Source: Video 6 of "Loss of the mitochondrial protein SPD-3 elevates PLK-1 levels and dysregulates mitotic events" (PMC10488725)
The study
The authors film the first mitotic division of one-cell C. elegans embryos and compare wild type with spd-3(oj35), a temperature-sensitive, maternal-effect mutant carrying a single amino acid change in SPD-3. Worms are kept at 16°C, warmed to 25°C for 4 h before analysis, and embryos are dissected out and imaged at room temperature.

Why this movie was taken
It is part of the analysis of the nuclear envelope during mitosis. Left panel WT, right panel spd-3(oj35). Green is NPP-22, a transmembrane nucleoporin used to mark the nuclear envelope (the caption says GFP tag, the text says mNeonGreen); red is mCherry::histone H2B, marking chromosomes. Spinning-disk confocal, 17 planes 1 µm apart, every 15 s; whether frames are projections or single planes is not stated. Each panel has its own clock, apparently min:s, and the two need not read the same. Scale bar 10 µm.

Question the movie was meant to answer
What do the shape and organisation of the nuclear envelope, and the chromosomes, look like through mitosis in each genotype, and do the two differ?

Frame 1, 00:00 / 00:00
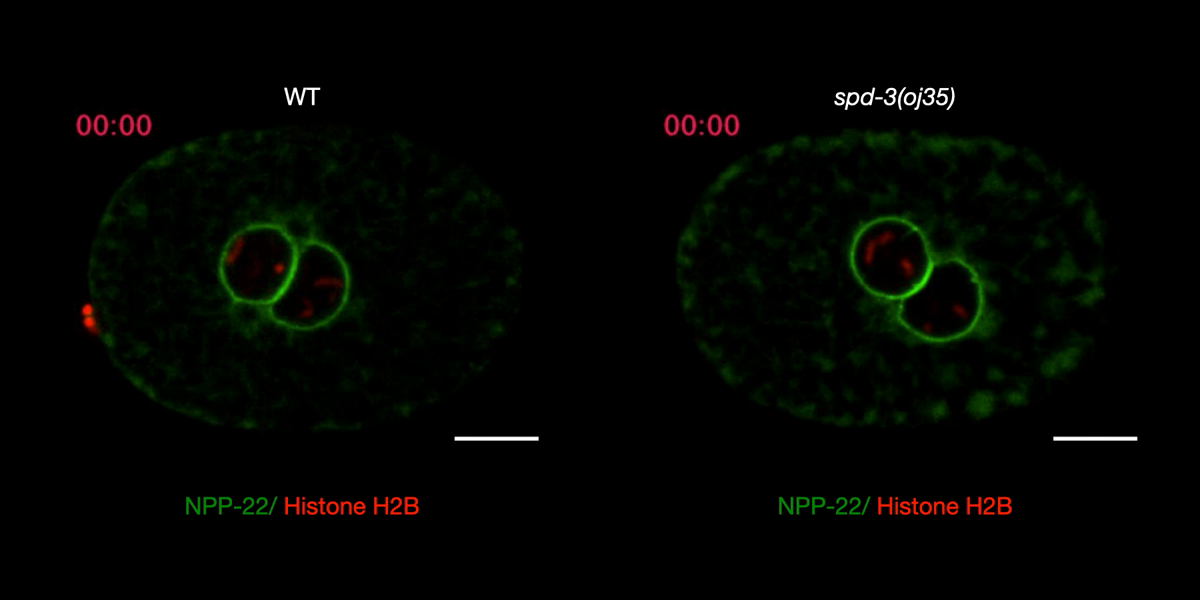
This is the *C. elegans* zygote, in which the egg and sperm pronuclei each carry six chromosomes and must combine them on one spindle. Normally the pronuclei meet, move to the cell centre and rotate with their centrosomes onto the long axis. Mitosis is semi-open: nuclear pores and lamina come apart, but membrane remnants persist around the spindle into anaphase. The membranes between the pronuclei must also open so that the parental chromosomes can mix. NPP-22, the worm NDC1, sits in the pore membrane and also in the ER. The movie asks whether a defect in mitochondrial SPD-3 alters this remodelling, directly or through energy supply or spindle function.

Both zygotes are in prophase, with pronuclei pressed together near the centre. NPP-22 forms continuous rims, brighter where two envelopes abut, so no breakdown is evident. H2B marks separate condensing chromosomes; too few are visible to count a full set, probably because this is a thin section. Diffuse NPP-22 beside the junction is probably ER gathered around centrosomes, which are unlabelled. H2B outside the wild-type embryo is probably a polar body, marking its anterior. The mutant has a small envelope dent and coarser peripheral ER patches, but one time point cannot establish a defect.

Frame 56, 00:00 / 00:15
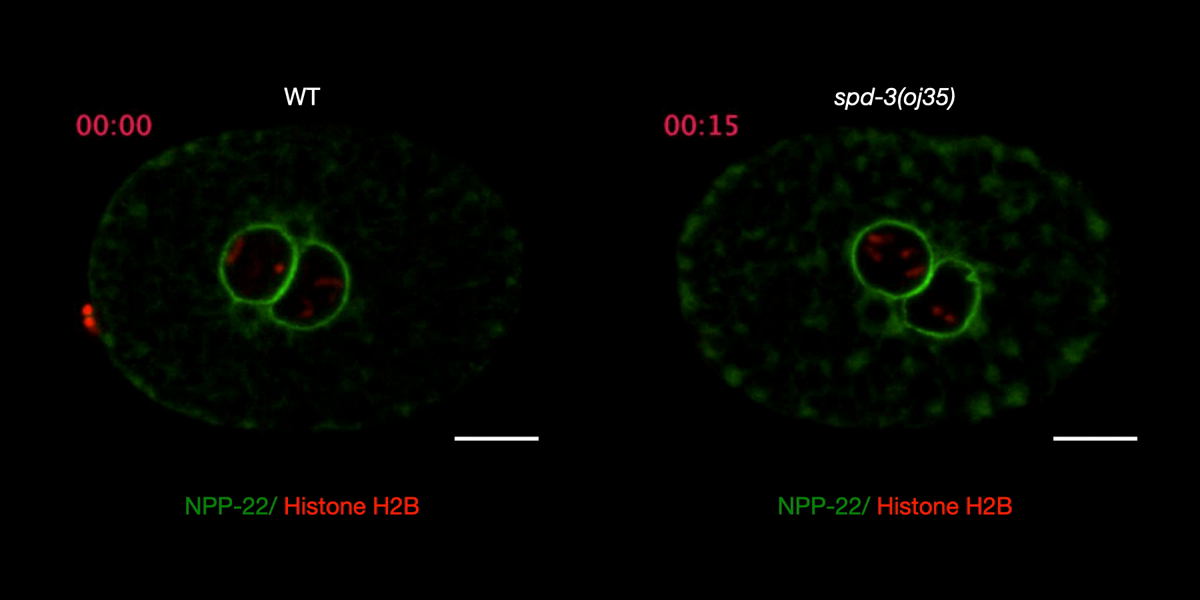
The mutant zygote is still in prophase, but the envelope of one pronucleus is starting to buckle. The small dent in its free surface has sharpened into an inward fold at the same site, and the rest of its outline has become more angular. NPP-22 still forms an essentially unbroken rim and a bright double layer at the junction, so the envelope is deforming rather than clearly breaking down. Microtubule or dynein forces on a softening lamina could probably do this, and wild-type envelopes also distort before breakdown, so it is not yet a mutant trait.

NPP-22-marked ER now rings a round clear zone beside the junction, probably a centrosome, whose dense core excludes membrane. H2B shows more short, separate rods in the rounder pronucleus; chromosome movement or a small focus shift explains this as well as further condensation does.

The wild-type clock and image have not advanced, so this interval offers no comparison between genotypes.

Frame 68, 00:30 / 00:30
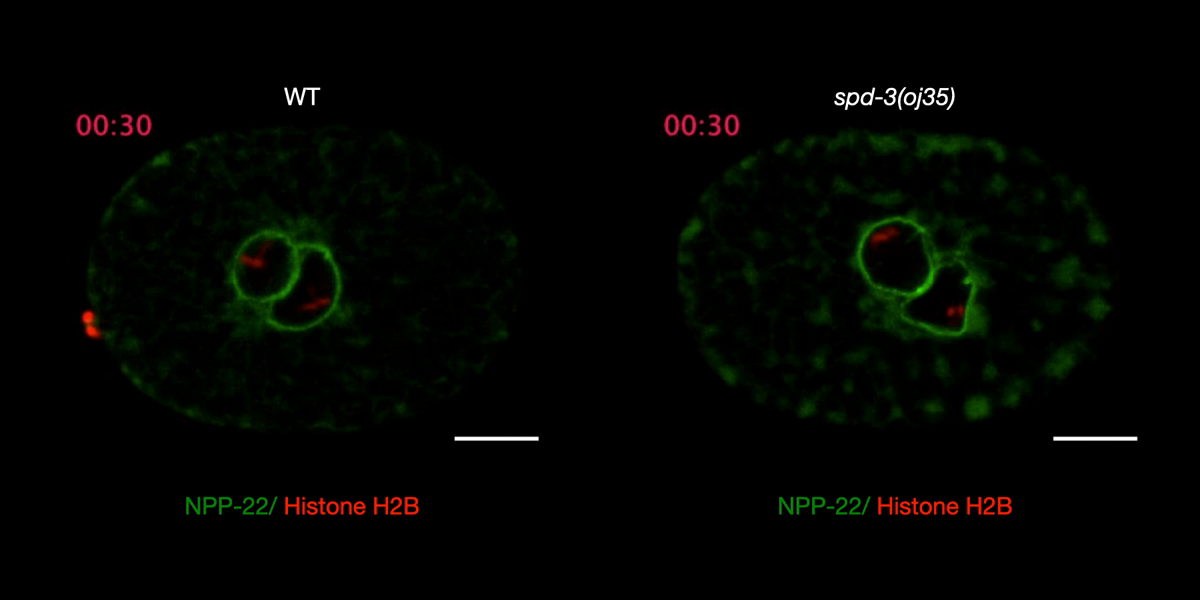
The two zygotes are now at the same clock time, and their envelopes differ in shape. Both wild-type pronuclei keep smooth outlines, whereas the mutant's folded pronucleus has bent within one 15 s step into an angular pocket with straight and indented sides. Its NPP-22 rim is uneven, fainter beside a centrosome, but no clear gap has opened. Microtubules from the asters probably push or pull on a weakening lamina; mistimed disassembly or a stage difference could also explain it.

The bending does not bring an unusual loss of size. Over 30 s the folded pronucleus's section shrinks by about a quarter, much as the rounder wild-type pronucleus does, and the other wild-type one shrinks by about a sixth; the mutant's round pronucleus shrinks by only a tenth. This could be normal shrinkage before breakdown or a changed section. In both embryos, NPP-22-marked ER is gathering on both sides of the junction, suggesting that the centrosomes still flank the pronuclei and have not aligned with the long axis.

H2B shows fewer, more clustered rods; condensation and chromosome movement probably contribute, but focus may too. The mutant's coarse ER patches have now persisted for 30 s, so they are not flicker, though this is one embryo.

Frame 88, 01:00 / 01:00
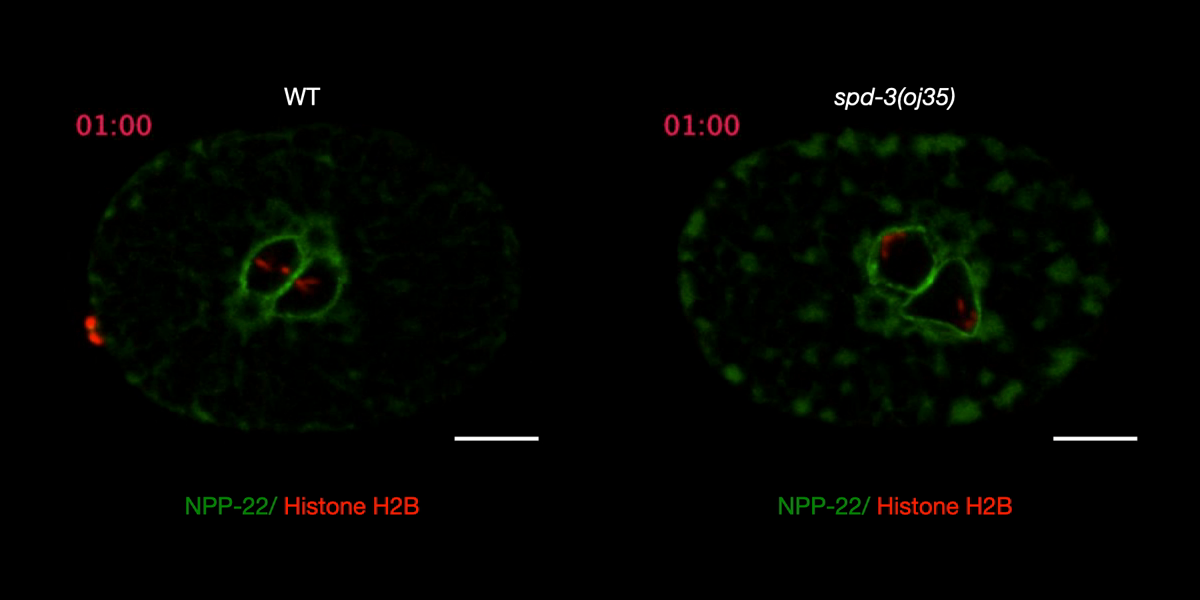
Wild-type chromosomes are moving toward the other parental set, while the mutant's stay at the far sides of their pronuclei. In wild type, at least one H2B rod of each set now touches its face of the junction, though part of the anterior set still lies deeper in its pronucleus; in *spd-3*, the rods lie against the envelope away from the junction. Early spindle microtubules probably drive the wild-type movement through envelope that has become permeable near the centrosomes. The mutant could be delayed or have impaired microtubule capture, though a single section may miss chromosomes.

Wild-type pronuclei have also lost their roundness and flattened at the junction, so distortion alone is not a mutant trait. The mutant's deep fold has smoothed into a triangular outline of about the same area, so its envelope is being reshaped rather than emptied. Its other pronucleus has become smaller and polygonal, with a thinner, beaded rim beside one centrosome, possibly local breakdown. NPP-22 persists at both junctions, so the parental compartments remain separate. ER now rings both probable centrosomes in each zygote, still oblique to the long axis and about 12 µm apart in both.

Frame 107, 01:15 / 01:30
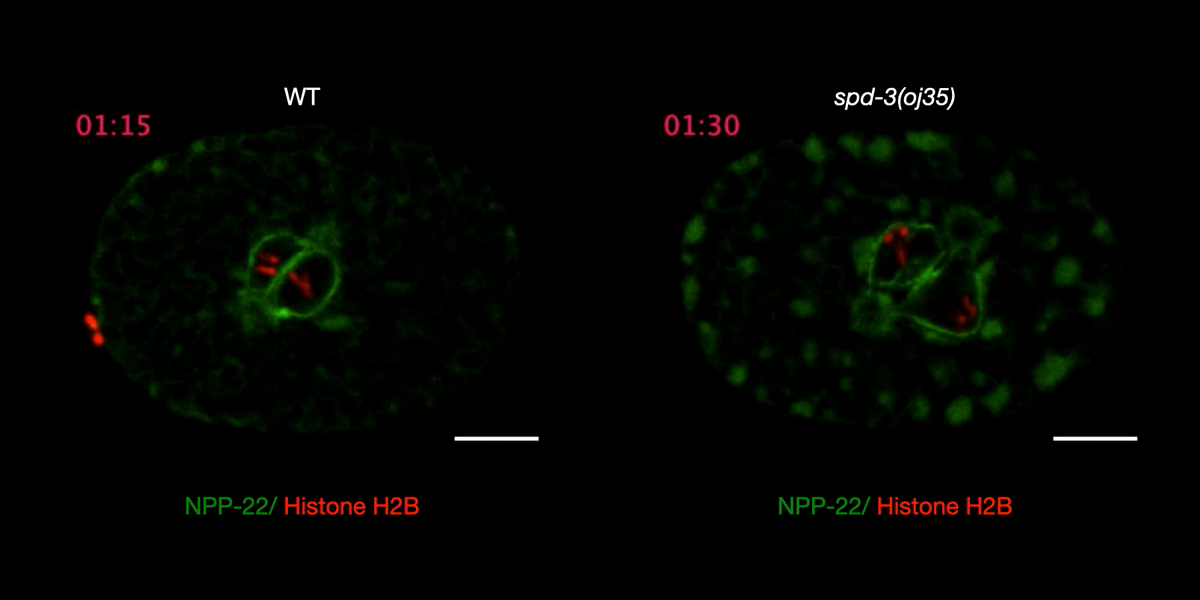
The mutant's nuclear envelope is now probably starting to open, first where it faces the centrosomes. By 01:15 the two envelopes are already parting at the ends of the straightened junction; by 01:30 the NPP-22 rim of the polygonal pronucleus stops short beside one centrosome, and the triangular pronucleus has lost its sharp outline at the corners nearest both. In other work, *C. elegans* envelopes also break down first near centrosomes (PMC7544505), where microtubules and mitotic kinases such as PLK-1 probably act on pores and lamina, so the pattern itself looks normal. The bright junction has frayed into several NPP-22 strands; the two envelopes may be loosening or folding, or are cut obliquely.

The mutant's centrosomes are also moving apart early, from about 12.4 to 14.6 µm in 30 s, while wild type's stay near 12 µm. Mutant chromosomes still lie mainly on the far sides, although one H2B rod now reaches inward, which suggests delayed rather than absent movement. In wild type, 15 s earlier by its clock, rods cluster close to both faces of a largely continuous junction, within more compact pronuclei. Neither zygote has merged its parental chromosomes.

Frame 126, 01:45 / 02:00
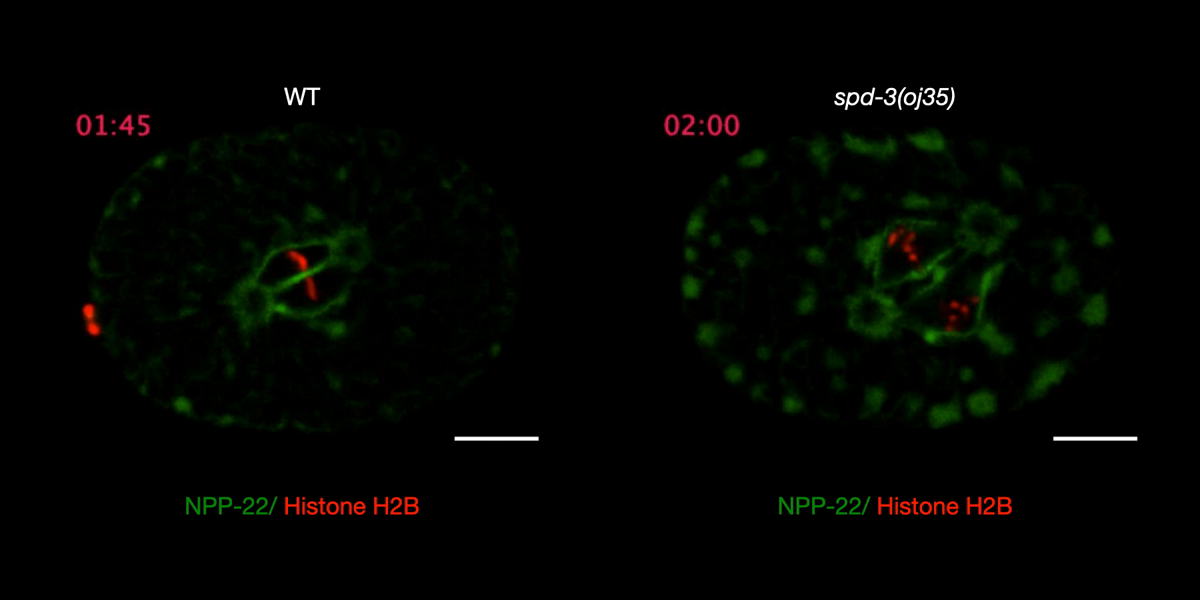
The wild-type chromosomes have lined up into a near-metaphase plate while membrane still runs between the parental sets. By 01:30 the H2B rods form one bar per pronucleus, end to end across the junction; by 01:45 they nearly meet. The NPP-22 junction persists, and a gap hidden at the crossing cannot be judged. The envelopes are drawn into a spindle-like shape between ER-ringed centrosomes, and one has opened beside a centrosome. The centrosome axis has swung from about 45° to 30° off the long axis, probably through dynein pulling on astral microtubules.

The mutant's envelopes are fragmenting without comparable alignment. Its rims are now disconnected NPP-22 strands, strengthening the case for breakdown, yet H2B remains in two clusters of dots roughly 10 µm apart. With envelopes at least as open as wild type's, a simple whole-cell delay looks less likely. Its axis has turned only slightly, but its centrosomes have been driven from 14.6 to 17 µm apart, against 13 µm in wild type. Poles also separate early in other work when chromosomes lack load-bearing attachments to both poles (PMC6303103), so late or weak kinetochore attachment probably links the two defects.

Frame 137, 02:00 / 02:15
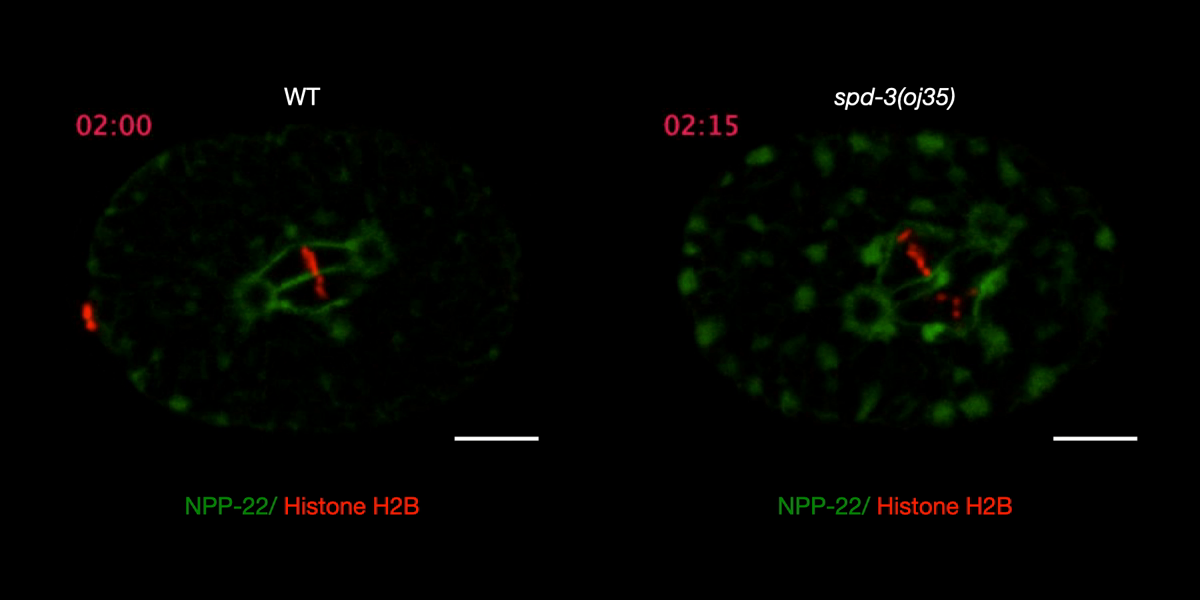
The mutant's chromosomes are now congressing, but one parental set is well ahead of the other. In one 15 s step, one loose H2B cluster has become a bar nearly perpendicular to the centrosome axis, ending at the NPP-22 strands between the pronuclei. The other set is still scattered dots but has moved inward, bringing the two groups from roughly 10 to 7–8 µm apart. Spindle microtubules have probably engaged at least the first set, yet the centrosomes still drift apart, to nearly 18 µm, so attachments that hold the two poles together are probably incomplete. A focus shift could hide chromosomes. More of the second pronucleus's rim has faded, while bright membrane clumps remain.

Wild type has a straight, almost continuous plate. NPP-22 strands still approach it from both centrosomes, so any membrane gap probably lies at the plate itself, where H2B obscures it. Its spindle has lengthened from about 13 to 15 µm with chromosomes already aligned, and turned to about 20° off the long axis; the mutant's remains near 35°, so rotation lags too.

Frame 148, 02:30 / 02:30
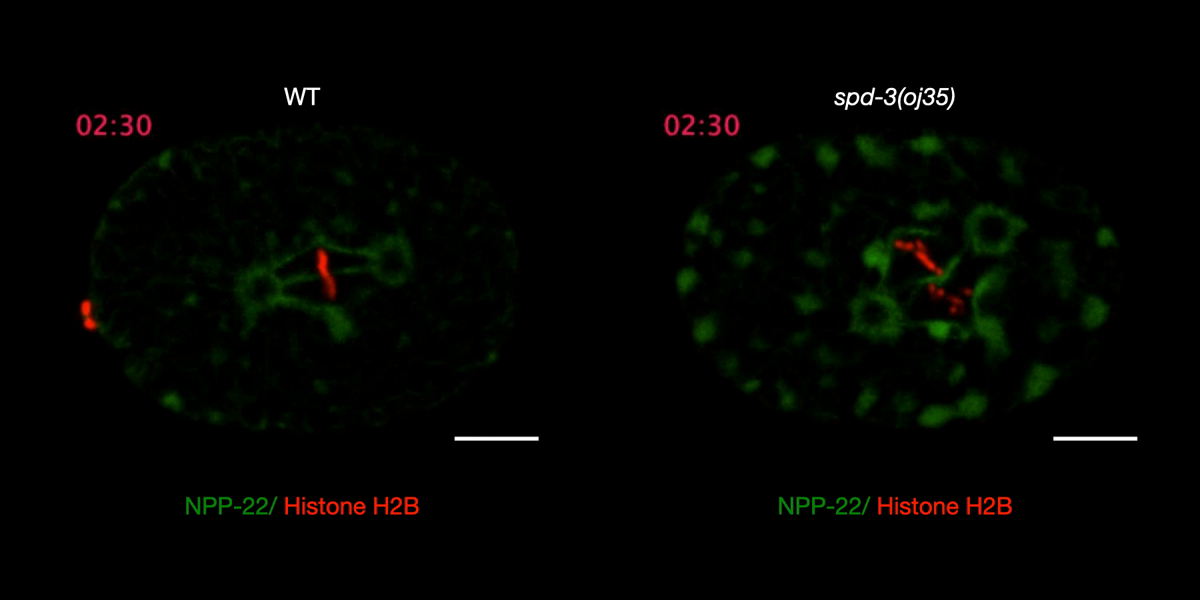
The mutant's lagging parental set is now gathering, but the two sets remain separate. In one 15 s step its scattered H2B dots become a denser, irregular cluster, offset from the other set's bar, with their centres about 6 µm apart. More chromosomes entering the section could contribute. The leading bar still has a bent outer end, so its alignment is incomplete too. The centrosomes have stopped moving apart, at about 17.5 µm. An NPP-22 strand still runs into the narrow space between the sets. In other work, opening the membranes between pronuclei depends on PLK-1 and on chromosome alignment, so late congression could probably prolong this separation. The reverse, membrane obstructing congression, looks less likely: with a non-phosphorylatable lamin the barrier persists, yet chromosomes align in 7 of 12 embryos (PMC7544505).

Wild type is holding a metaphase plate, now continuous across the former boundary, with no anaphase separation. Its NPP-22 strands have thinned over 30 s, perhaps through membrane remodelling, though bleaching or focus could contribute. Its spindle has lengthened to about 16 µm and turned to about 10° off the long axis, while the mutant's stays near 35°, widening the rotation difference.

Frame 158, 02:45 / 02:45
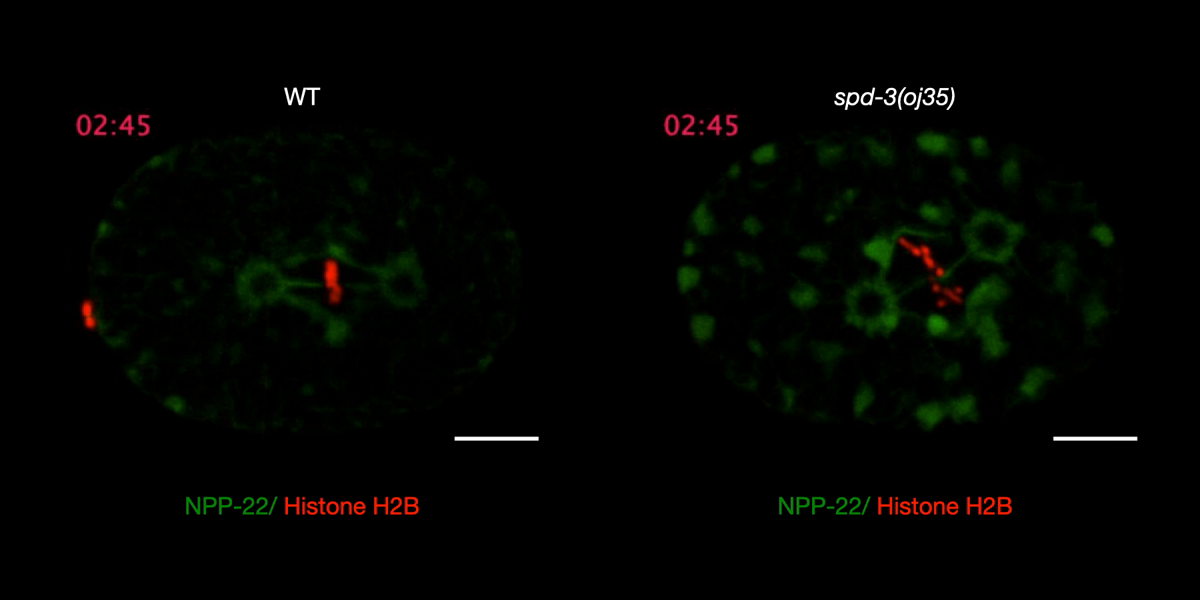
The mutant's parental chromosomes are still being drawn together, and its spindle poles are now being drawn together as well. The lagging H2B cluster has moved closer to the leading bar, from roughly 6.3 to 5.5 µm between centres, and only a narrow space separates them. It remains a loose group of dots while its partner is a beaded, slanted line. The centrosomes, which had been moving apart, close from 17.5 to 16.7 µm; a tilting spindle could contribute, but both rings stay sharp. In other work such a bump in pole separation marks late load-bearing attachment (PMC6303103), so kinetochores of both sets are probably now linking the poles.

The bent NPP-22 strand between the sets has become thin and nearly straight from one centrosome to the other, resembling wild type at about 01:45. Spindle forces have probably straightened it, though a focus shift could contribute. The mutant's axis has also turned, to about 30° off the long axis, so rotation is delayed rather than stalled.

Wild type has completed rotation, with its spindle now along the long axis. Its plate is shorter and thicker, probably from tighter alignment or a changed view, and shows no anaphase split. The NPP-22 strand has faded most beside the plate, suggesting but not proving a gap there.

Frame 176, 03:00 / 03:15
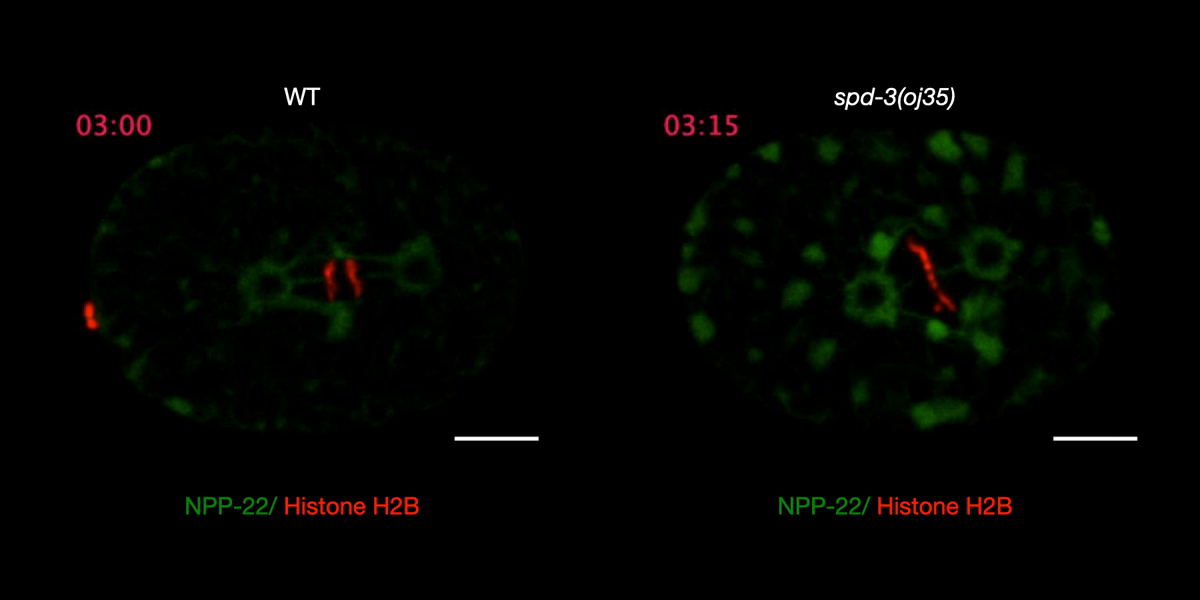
The wild-type zygote has entered anaphase, while the mutant is only now assembling a single metaphase plate. Between 02:45 and 03:00, the wild-type H2B plate splits into two parallel sets about 3 µm apart, as expected once separase cuts cohesin. Its spindle shifts about 1–2 µm away from the polar body and lengthens slightly, probably through stronger posterior cortical dynein pulling. NPP-22 strands still flank the spindle, consistent with semi-open mitosis, but none is evident between the separating sets, which supports the suspected gap at the plate.

By 03:15, the mutant's two parental sets are joining end to end, about 75–90 s later than in wild type. The line is bent, with one chromosome dot beside it, and spans about 9–10 µm against 5 µm for wild type's last plate, so alignment remains incomplete. Its centrosomes have closed further, from 16.7 to 15 µm apart, as if the forming plate now resists the pull on the poles. The NPP-22 strand between the sets now fades near the chromosomes, suggesting late membrane opening, though focus could contribute. The mutant's axis has turned to about 20°. Its anaphase may be held back by the spindle checkpoint, but this is not tested here.

